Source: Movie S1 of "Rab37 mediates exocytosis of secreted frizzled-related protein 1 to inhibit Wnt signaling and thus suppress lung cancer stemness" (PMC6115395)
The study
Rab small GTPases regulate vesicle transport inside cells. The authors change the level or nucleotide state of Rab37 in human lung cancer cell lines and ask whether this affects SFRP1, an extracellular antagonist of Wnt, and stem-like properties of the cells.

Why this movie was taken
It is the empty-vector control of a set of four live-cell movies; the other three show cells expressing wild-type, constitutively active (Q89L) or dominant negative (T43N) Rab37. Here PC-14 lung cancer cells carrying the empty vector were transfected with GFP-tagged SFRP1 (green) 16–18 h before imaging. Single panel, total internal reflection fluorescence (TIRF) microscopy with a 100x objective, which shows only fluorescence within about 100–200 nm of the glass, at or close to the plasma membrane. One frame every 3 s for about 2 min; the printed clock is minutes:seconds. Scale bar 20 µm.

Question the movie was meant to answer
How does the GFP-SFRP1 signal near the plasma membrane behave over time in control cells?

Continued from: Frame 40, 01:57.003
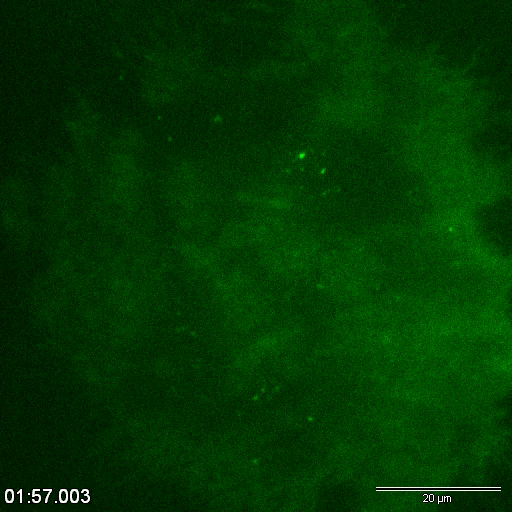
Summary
SFRP1 is a secreted Wnt antagonist. In other work, such proteins pass through the ER and Golgi, and Rab-guided vesicles carry them to the plasma membrane to tether and fuse. This PC-14 control cell, with only its own Rab37, kept most visible GFP-SFRP1 puncta in place. The bright pair under its middle and the lone spot near a margin persisted from 0 to 117 s, as did several dimmer puncta. They are probably tethered or trapped carriers, though SFRP1 held outside the cell also fits.

Two carriers did travel. A soft one inside the margin moved about 15 µm toward the lone spot between 15 and 78 s, at 0.1–0.7 µm/s, then stayed parked about 6 µm from it. A finer one crept about 9 µm out from the edge of the distant cluster between 54 and 117 s. Many other puncta faded and returned at the same sites, mostly from a small focus oscillation. The haze seemed to pulse because each frame appears scaled to its brightest punctum, not because cargo came or went. Near the bright pair, a carrier flared at 90 s, became a broad faint patch at 93 s and was gone by 96 s.

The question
The movie answers this partly. In this control cell, GFP-SFRP1 near the membrane is a patchy haze of stable pattern with sparse puncta, mostly immobile: 0, 24, 63, 87 and 117 s show the same main sites. Two carriers move slowly but persistently. The 90–96 s event is the best candidate for secretion, but movement and sinking of a carrier remain possible. A patch that faded by 27 s did not return, for reasons the movie cannot show. Release is therefore at most rare here, and 3 s sampling can miss rapid cargo escape. One control cell cannot show what Rab37 does; that needs the other three movies and more cells.

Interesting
1. The brightest puncta stay fixed for 2 min. They could be carriers waiting for a limiting tethering or fusion step, or extracellular deposits. Immobility is certain, the cause is not. Anti-GFP antibody on unpermeabilised cells, or an acid wash, would identify external SFRP1.

2. The two mobile carriers average about 0.15–0.25 µm/s, against 1.2–1.7 µm/s for kinesin-driven secretory vesicles in HeLa cells (PMC7710357). Short motor runs, track switching or drag through cortical actin could explain this. I am confident of the movement, less so of a few links where the spots were faint, and not of the mechanism. Faster imaging with labelled microtubules and actin, plus nocodazole or latrunculin, would test it.

3. The marginal carrier stops near the cell's edge and then stays without emptying. In other cells, secretory carriers are delivered along microtubules to fusion sites beside focal adhesions (PMC6605799). Capture near such a site is a guess here. Labelled paxillin and a pH-sensitive SFRP1 tag would show whether it stops beside an adhesion and whether it later fuses.

